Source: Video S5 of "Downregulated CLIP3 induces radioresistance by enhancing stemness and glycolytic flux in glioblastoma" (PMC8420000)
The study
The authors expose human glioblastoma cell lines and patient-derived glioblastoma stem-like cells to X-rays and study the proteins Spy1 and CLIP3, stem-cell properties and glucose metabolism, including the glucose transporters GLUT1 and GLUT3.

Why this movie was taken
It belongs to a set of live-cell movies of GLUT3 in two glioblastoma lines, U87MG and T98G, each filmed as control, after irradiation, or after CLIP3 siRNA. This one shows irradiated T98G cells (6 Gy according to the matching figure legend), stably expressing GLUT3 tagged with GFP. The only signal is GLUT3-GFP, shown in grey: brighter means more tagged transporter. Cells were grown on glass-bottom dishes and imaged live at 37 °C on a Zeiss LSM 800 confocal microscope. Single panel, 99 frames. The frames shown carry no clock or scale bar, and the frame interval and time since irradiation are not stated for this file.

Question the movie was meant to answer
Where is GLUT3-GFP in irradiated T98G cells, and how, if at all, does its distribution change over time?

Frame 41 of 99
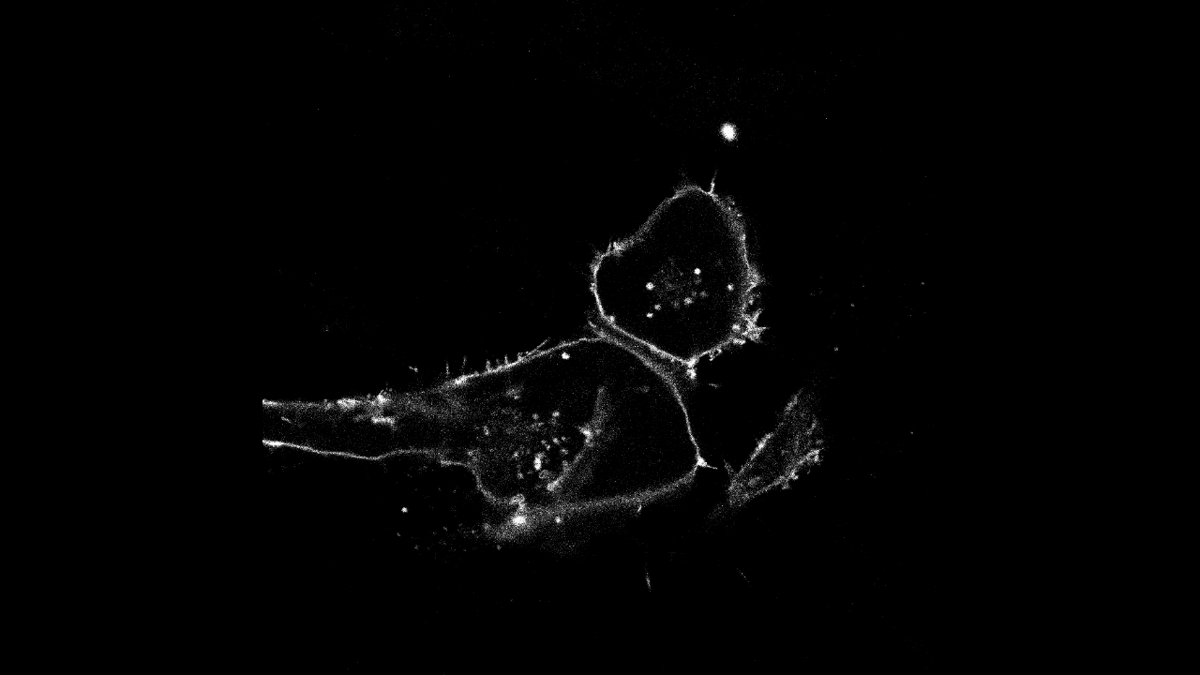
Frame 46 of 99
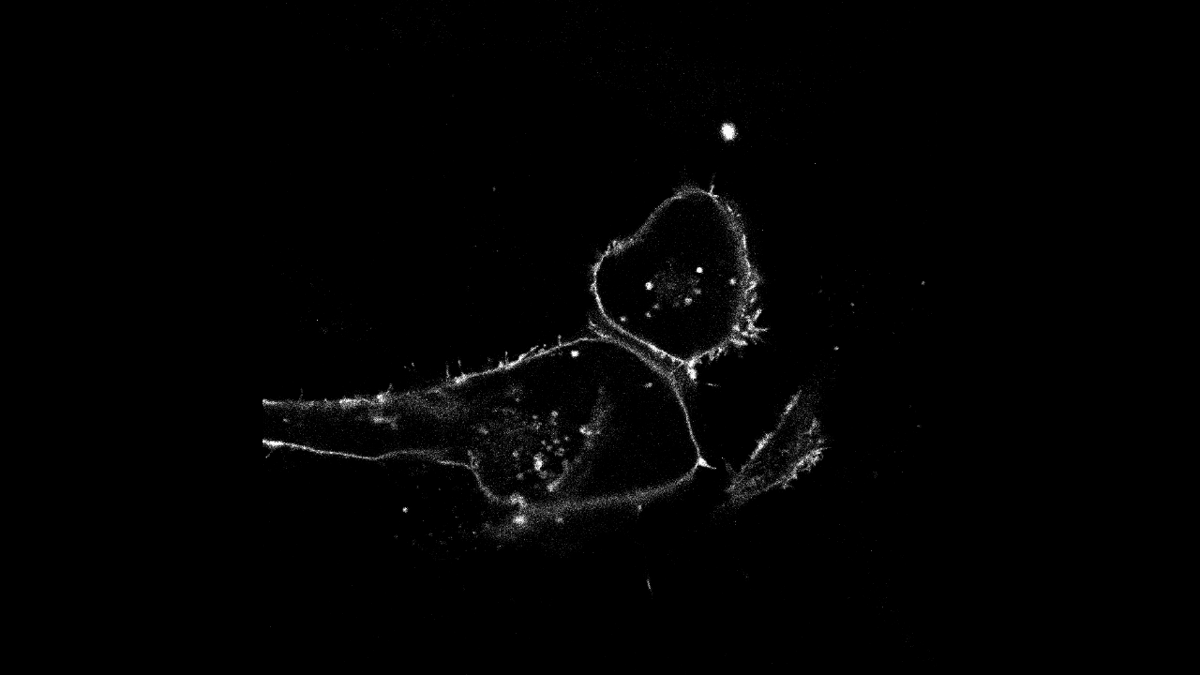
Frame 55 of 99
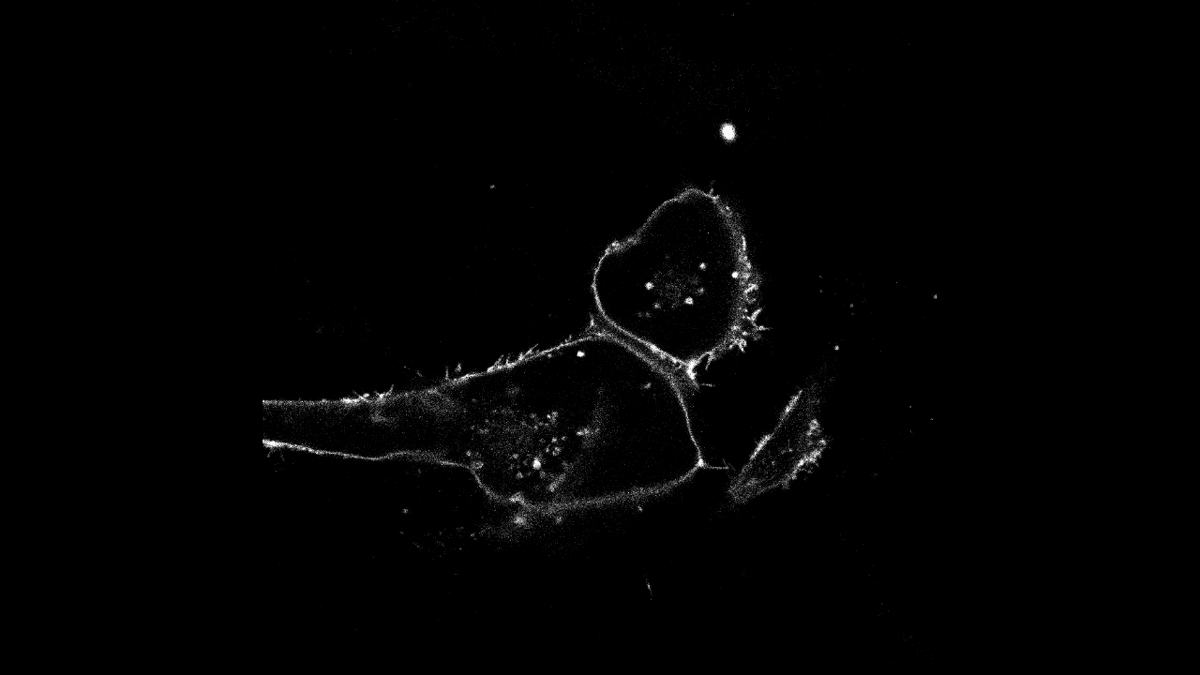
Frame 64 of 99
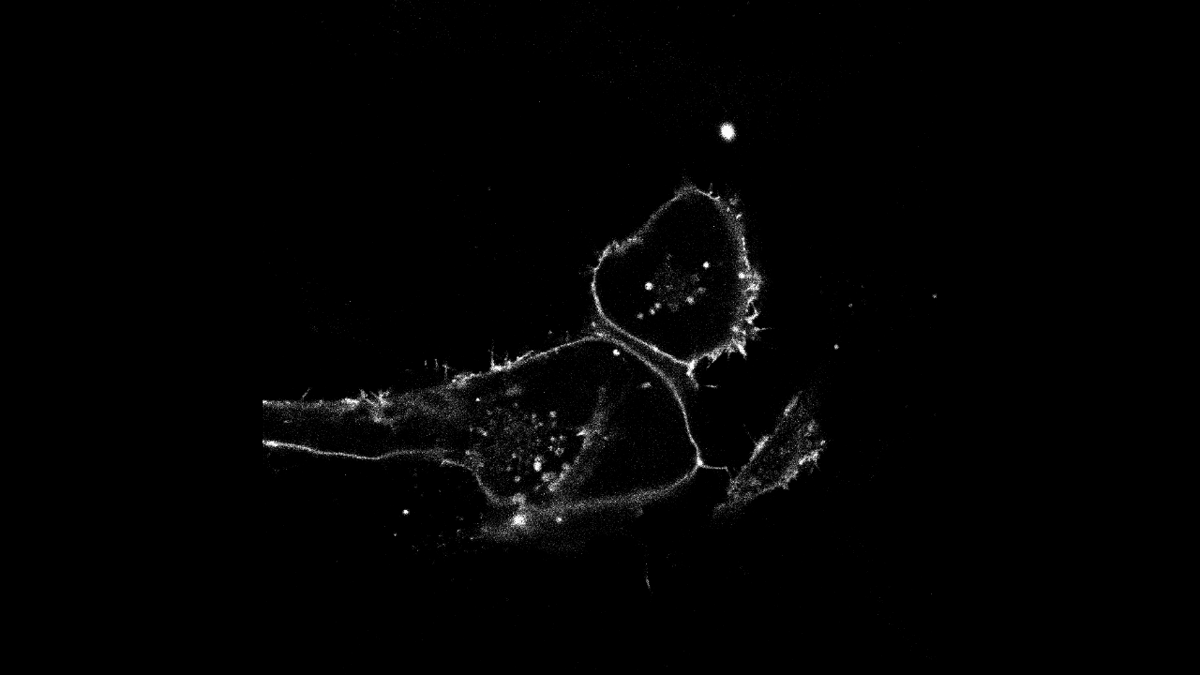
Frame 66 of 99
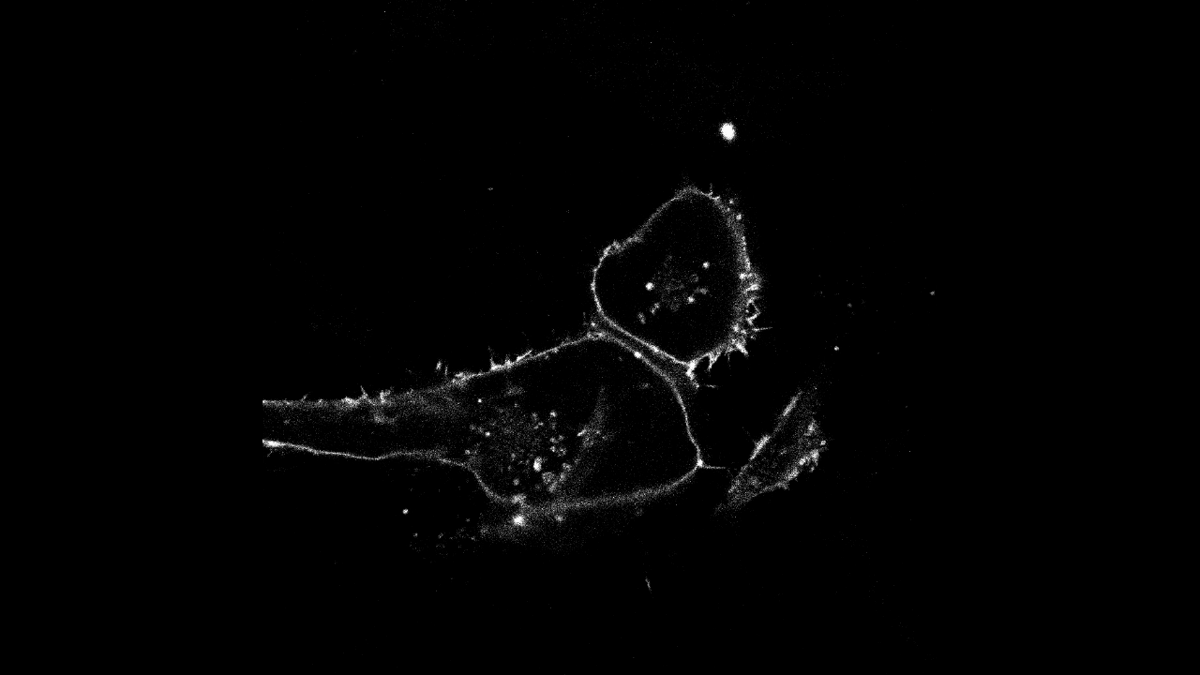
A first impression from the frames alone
A long run beneath the cortex, arrival at the contact, loss, then a similar carrier leaving inward from the same place. Seen: a bright punctum slides under the free edge from about frame 40, reaches the contact rim at frame 65 and is gone by frame 68, without the adjacent rim brightening. A similar punctum is in the rim at frame 73, inside the cell by frame 76, and moves deeper to about frame 85 before slowing. Inference: this may be a second dock-and-release event, now in the other cell, or local fusion followed by compact retrieval of the same cargo. Identity across the five-frame gap is not established. The route hugging the membrane suggests cortical tracks.

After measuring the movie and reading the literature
Transporter packet visits cell edge, fades, returns
In one tumour cell, a bright packet of a sugar transporter travelled to the edge touching a neighbour, faded from view for five frames, and a packet of about the same brightness then left from the same spot, most simply the same packet slipping out of the thin imaged layer and back.

The cause of the disappearance cannot be tested here: there is no z-stack, no pH-sensitive tag and no cytoskeleton label, and the evidence is one event in one cell.

The event itself is real. A bright GLUT3-GFP carrier in the elongated cell is parked inside the free edge from frame 1, starts to move at frame 40, pauses twice, then jumps to the rim facing the rounder cell at frame 65. It is dimmer at 67 and cannot be told from rim texture in 68-72. At 73 a carrier is visible again 3.9 px from the last position, dim for one frame, then bright; it leaves inward and nearly stops after frame 85.

The carrier that returned resembles the one that arrived: brightness 8,184 against 8,043, though cores are often clipped. No comparable carrier occupies this part of the cell at another time. The rim gained no significant signal within 15 px (776, null SD 886), where the carrier itself registered 5,400-6,000. Focus held, no frames repeat and drift is small.

One measurement leans the other way. In a wider window the rim excess stays high in frame 67 as the spot dims, then falls over 68-70, as spreading cargo might. Its five-frame mean, 1,796, is within the null (SD 1,463, maximum 3,332), and the whole image was brighter in 64-68. I therefore keep about 70% for one intact carrier leaving the thin confocal slice and returning, about 14% for two carriers, and about 11% for partial fusion. Full fusion with recollection of the same cargo is unlikely. The tilted wall that would carry it out of plane is inferred from a broad, diffuse rim.

The remark that the route hugs the membrane is wrong: the carrier cuts nearly straight to the contact while the edge curves away, leaving it 11-13 px inside. 'Dock and release' is stronger than the data.

The source paper reports only increased surface trafficking. Its Fig. 4F appears to use the rounder cell of this movie, with arrows on another carrier moving outward; this event is not shown. The nearest opened work found directed granules near the membrane of resting chromaffin cells moving toward and away equally often, so retreat is ordinary; only the GLUT3 example is new. No clear repeat was found in 5 other movies, but the automatic search also misses this event, so its absence says little.

The modest lesson: in a single slice, neither arrival at the rim nor disappearance there is evidence of delivery.

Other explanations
(1) Two different carriers, one leaving or fusing and another arriving: about 14%. For: gap unresolved. Against: same place within 4 px, similar brightness, no comparable second carrier in this area.
(2) Partial fusion (kiss-and-run) with most cargo kept, plus loss from the plane: about 11%. For: plain GFP cannot report a pore, clipping hides small loss, wide-window decay in 67-70. Against: partial fusion alone does not remove the punctum; the decay is within the null.
(3) Full fusion, then compact retrieval of the same cargo: about 3%. For: the same ambiguous decay. Against: no significant excess within 15 px (776, null SD 886) and return at about full brightness within six frames. Spread beyond about 40 px in one frame would evade the test, but then full recollection is implausible.
(4) Artefact (focus jump, repeated frame, drift): about 2%; resident spot, sharpness and frame checks are against it.
Cortical tracks: not supported by the path, which is nearly straight and leaves the edge; no cytoskeleton label, so any track is untested.

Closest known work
Nearest opened: PMC3906151 (passages): z-stack tracking of secretory vesicles in chromaffin cells; vesicles switch between caged and directed motion near the membrane, and at rest directed motion is evenly split toward and away from it. Same: approach, pause, retreat in the subcortical zone. Differs: dense-core granules, many tracks in 3D. Left as new: only one example with GLUT3-GFP, in an irradiated T98G cell, at a cell-cell contact.
PMC4217495 (passages): endosomal receptor carriers in neurons partly release and keep cargo by kiss-and-run. Differs: pH-sensitive tag shows pore opening and carriers stay at the membrane.
PMC3423385 (passages): GLUT4 vesicle fusions lie near microtubules; visible long-distance runs before fusion do not explain this. Differs: GLUT4, adipocytes, fusions.
PMC4297405 (passages): GLUT3 is Rab11-dependent cargo in neurons; the passages returned contain no live tracking of GLUT3.
PMC8440521 (opening only, not opened): without functional exocyst, vesicles mainly kiss-and-run.
PMC2171949 and PMC2658084 (GLUT4 halting, tethering, fusion): not in the open collection; leads only.

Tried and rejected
Focus loss, repeated frames and drift as the cause of the gap: rejected. A lasting rim residue at the exit point in 68-72: values 28-45 are within rim texture, not counted. Rim brightening: not significant within 15 px, ambiguous within 25 px. Gap detector across movies: dominated by filopodial and rim hits and misses this event, so it gives no rate. Hugging the membrane: rejected. Treatment comparison: not attempted beyond counts, one movie per condition with different brightness.

